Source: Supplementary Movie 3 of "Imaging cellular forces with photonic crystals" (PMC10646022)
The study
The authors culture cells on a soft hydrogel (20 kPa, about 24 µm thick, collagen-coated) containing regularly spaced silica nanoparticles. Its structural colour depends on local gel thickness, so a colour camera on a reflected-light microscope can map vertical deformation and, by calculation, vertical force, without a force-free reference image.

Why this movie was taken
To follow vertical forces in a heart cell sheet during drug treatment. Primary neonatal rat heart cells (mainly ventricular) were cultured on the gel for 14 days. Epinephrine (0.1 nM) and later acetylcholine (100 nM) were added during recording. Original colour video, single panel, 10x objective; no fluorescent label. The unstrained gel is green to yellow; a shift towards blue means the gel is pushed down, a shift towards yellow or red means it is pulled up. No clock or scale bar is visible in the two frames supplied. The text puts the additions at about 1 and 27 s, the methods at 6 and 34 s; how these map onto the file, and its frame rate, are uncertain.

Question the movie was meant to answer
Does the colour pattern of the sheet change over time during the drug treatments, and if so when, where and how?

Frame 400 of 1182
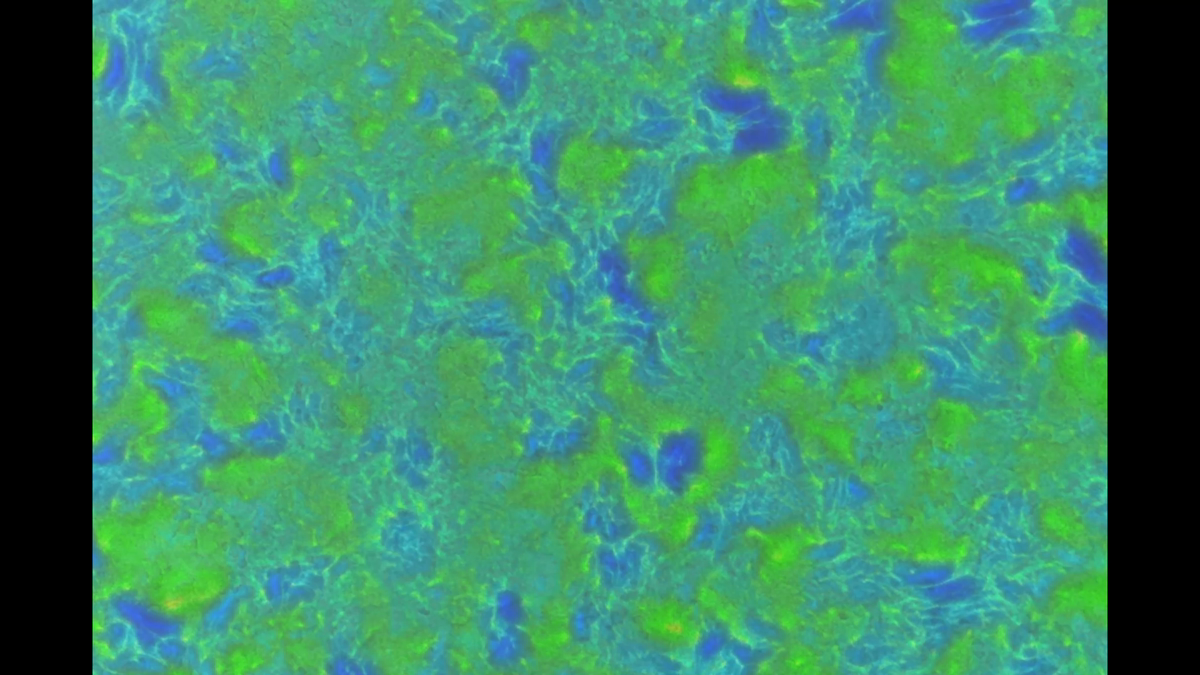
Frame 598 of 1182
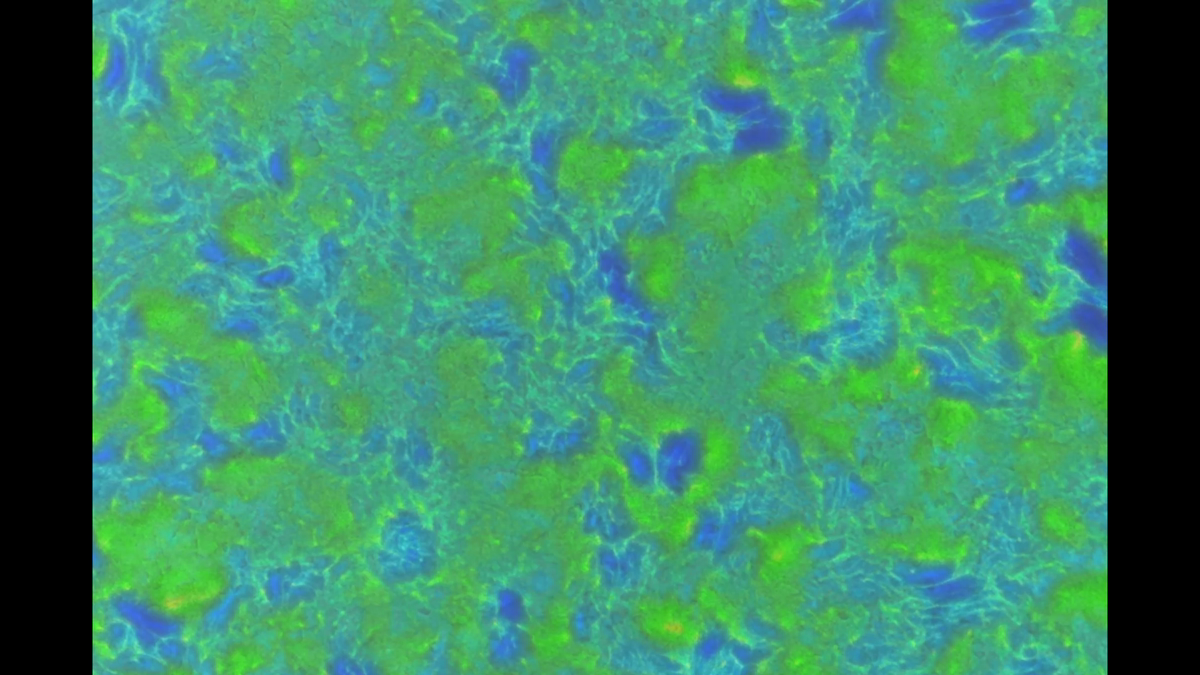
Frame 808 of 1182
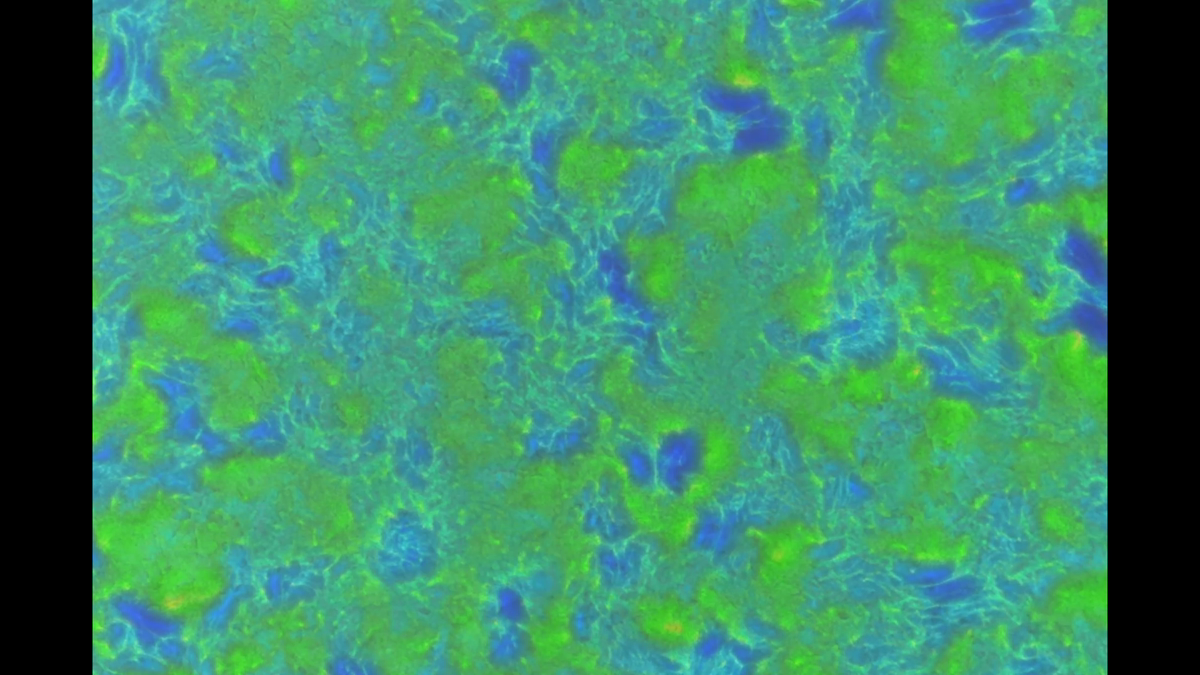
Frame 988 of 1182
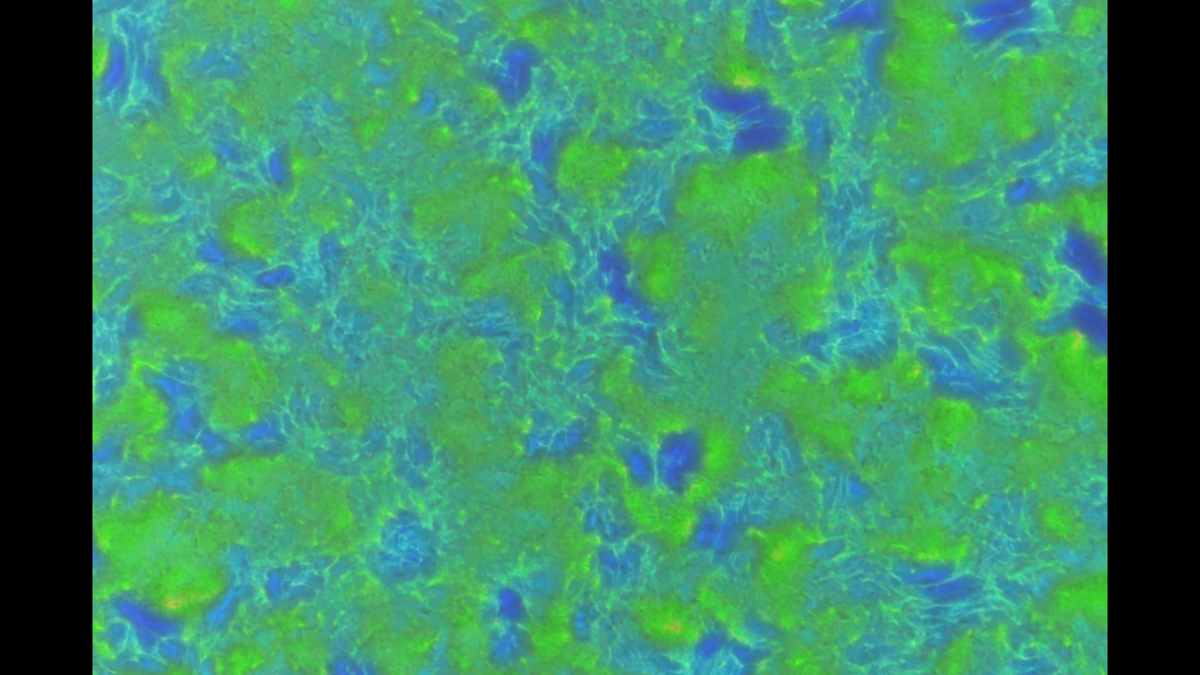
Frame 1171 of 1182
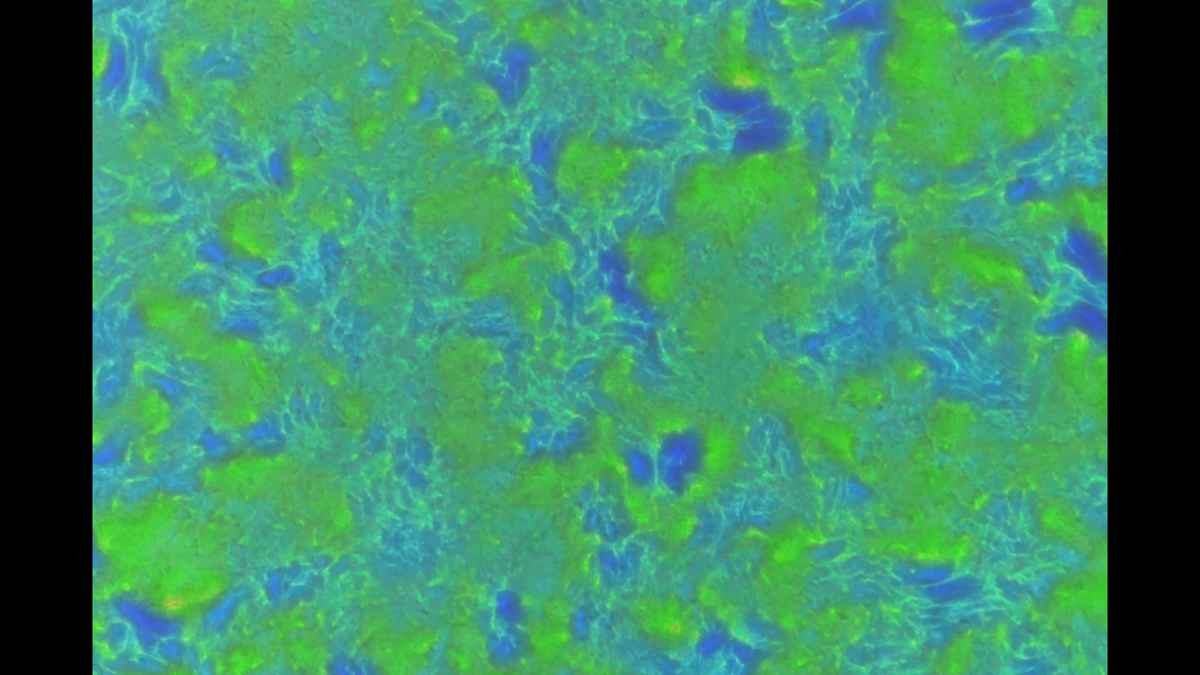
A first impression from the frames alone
Post-arrest twitches may creep through the patch as slow waves, unlike the near-simultaneous beats. Seen: during beating the kymograph bands have nearly vertical edges, so the sampled line contracts almost together. After about frame 1033 it instead shows faint, thin, partly slanted streaks confined to short stretches. The notes record one end of the patch contracting near frame 1111 and an adjoining region several frames later. Inference: slow, local spread would fit calcium waves within or between cells better than a gap-junction-conducted action potential, so the same tissue may switch from electrical to calcium-driven spread. Separate small groups firing one after another by chance would look similar with so few events.

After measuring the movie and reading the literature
Stopped heart sheet keeps twitching in scattered spots
In one movie, after a heart cell sheet stopped beating together, ten mapped small areas that had all followed the shared beat kept twitching, with no timing link found between areas more than 60 micrometres apart.

What cannot be settled comes first. There is one sheet, one stretch of about five seconds after arrest, no voltage or calcium dye, and no second movie with an arrest. My wave test is strong only if most events belong to waves of 200-400 um/s (power 0.98); for 100 um/s it is 0.33, and if only a quarter to half of events ride waves it is 0.03-0.37. Occasional slow spread is therefore not excluded.

Beating ends near frame 1000. While it lasts, 4 of 5 measured beats activate the right patch within about 2 frames, and the restart beat takes 4.1. Afterwards, 2 of 4 bouts take 13-14.5 frames to involve its parts; the other two are short and small. The noted sequence near frame 1111 is present, about 9 frames apart, and starts before the key frame at 1111. The slanted streaks resolve into separate blocks with near-vertical edges.

The twitches are real local changes: 38 and 32 detections in post-arrest windows of 2.9 s, against 2 in the clean opening window. Two later pre-beat windows of 1 s give 6 each, overlapping post-arrest counts of 3-16; I attribute these to whole-image disturbance, without proof. One of the ten foci, (384,33), twitched alone before drug (frames 9-27), so the behaviour is not wholly a drug effect.

All 10 of 10 strong foci followed the shared beat. After it stopped, 0 of 44 pairs at least 60 um apart were synchronous, although chance alone would give only about one. The single closer pair was synchronous. Neighbours within 130 um are enriched at lags up to 3 frames (43 against 27.9, p 0.005) but not at 3-30 frames. That fits small units that fire as one, and does not fit a front that takes several frames to reach the next unit. Three units do show gradients of 370-960 um/s with R2 0.50-0.65, which I cannot dismiss. Re-encoding control beats did not create 0.45 s delays.

The best account is separate small units without a shared clock. Seen: local twitches and loss of common timing. Untested: whether calcium release or local pacemaking drives them, and whether acetylcholine matters.

The paper says beating stopped immediately and maps static stress; Fig. 4 and the supplements show no residual twitches. Twitch sites and lasting colour change overlap moderately (map r 0.43; 4 of 10 foci in the top tenth). Nearest known: sporadic calcium waves after pacing stops in rat trabeculae (PMC6062622). What is new is the setting, not the kind.

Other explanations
Slow wave crossing the patch, at least in some bouts (about 20%). For: C has a 0.3 s lower-right-to-left delay; linear fits give 960 um/s (R2 0.65, A), 372 um/s (R2 0.57, C lower right) and 663 um/s (R2 0.50, site 3). Decisive weakness of my test: if every event rode a wave, distance-lag power was 0.98 at 200-400 um/s, 0.78 at 1000, 0.33 at 100; my lag-count test had only 0.18, 0.75, 0.05, 0.00 at 100, 200, 400, 1000. If only a quarter to half of events did, distance-lag power was 0.03-0.37. So occasional waves are not excluded. Against: no consistent order, separate blocks rather than slanted streaks, and other units' fits have R2 0.08-0.32.
Small electrically coupled groups, each with its own conducted beat (part of the leading account; cannot be separated from calcium release here). For: the <=3-frame excess and near-uniform onset inside units.
One conducted sheet-wide beat at reduced amplitude (about 3%). Against: onsets staggered by up to 0.45 s versus about 0.05 s in beats.
Compression, drift or key-frame artefact (about 5%). For: whole-image steps every 30 frames; many unchanged blocks; late-pre detections. Against: local, reversible changes starting between key frames; beats scaled to 20% and re-encoded kept spread at 0.03 s (x264) or 0.09 s (mpeg4).
Passive relaxation (about 2%). Against: repeated rises at 6 of 10 foci.

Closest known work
Nearest: PMC6062622 (passages opened), rat trabeculae with isoproterenol and caffeine; after stimulation stops, calcium release is first uniform, then falls in amplitude and temporal homogeneity until 'only sporadic Ca2+ waves occurred'. Same: common timing gives way to scattered events after adrenergic drive. Differs: calcium dye, muscle strips, caffeine, electrical pacing. 
PMC9842683 (passages opened): permeabilised rat hearts; asynchronous calcium waves with oscillatory contractions, 117.8 um/s, not entering neighbouring cells. Differs: membrane injury.
PMC7771078 (abstract only): calcium response to single-cell laser injury; not tested.
Left as new: residual focal twitches read from gel deformation in a neonatal sheet after a drug-period arrest, at sites beat-locked moments earlier. It is a new setting for a known kind of behaviour.

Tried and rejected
Slow front: onset maps, plane fits, neighbour-lag permutation, distance-lag test and power, plus mixed-wave power, which was low. Focus-pair synchrony: no excess beyond 60 um, but shifted traces rarely give any either. Codec delay control. Pre-drug comparison over 121-209: 50 detections in a check, 0 per ~1 s; unreliable because of whole-image changes, reported as adverse. The pause (0 events, ~1 s) is too short to show that twitches are absent. Movie 2: no arrest, so no control. My earlier by-eye overlap with Fig. 4f is replaced by the measured comparison.

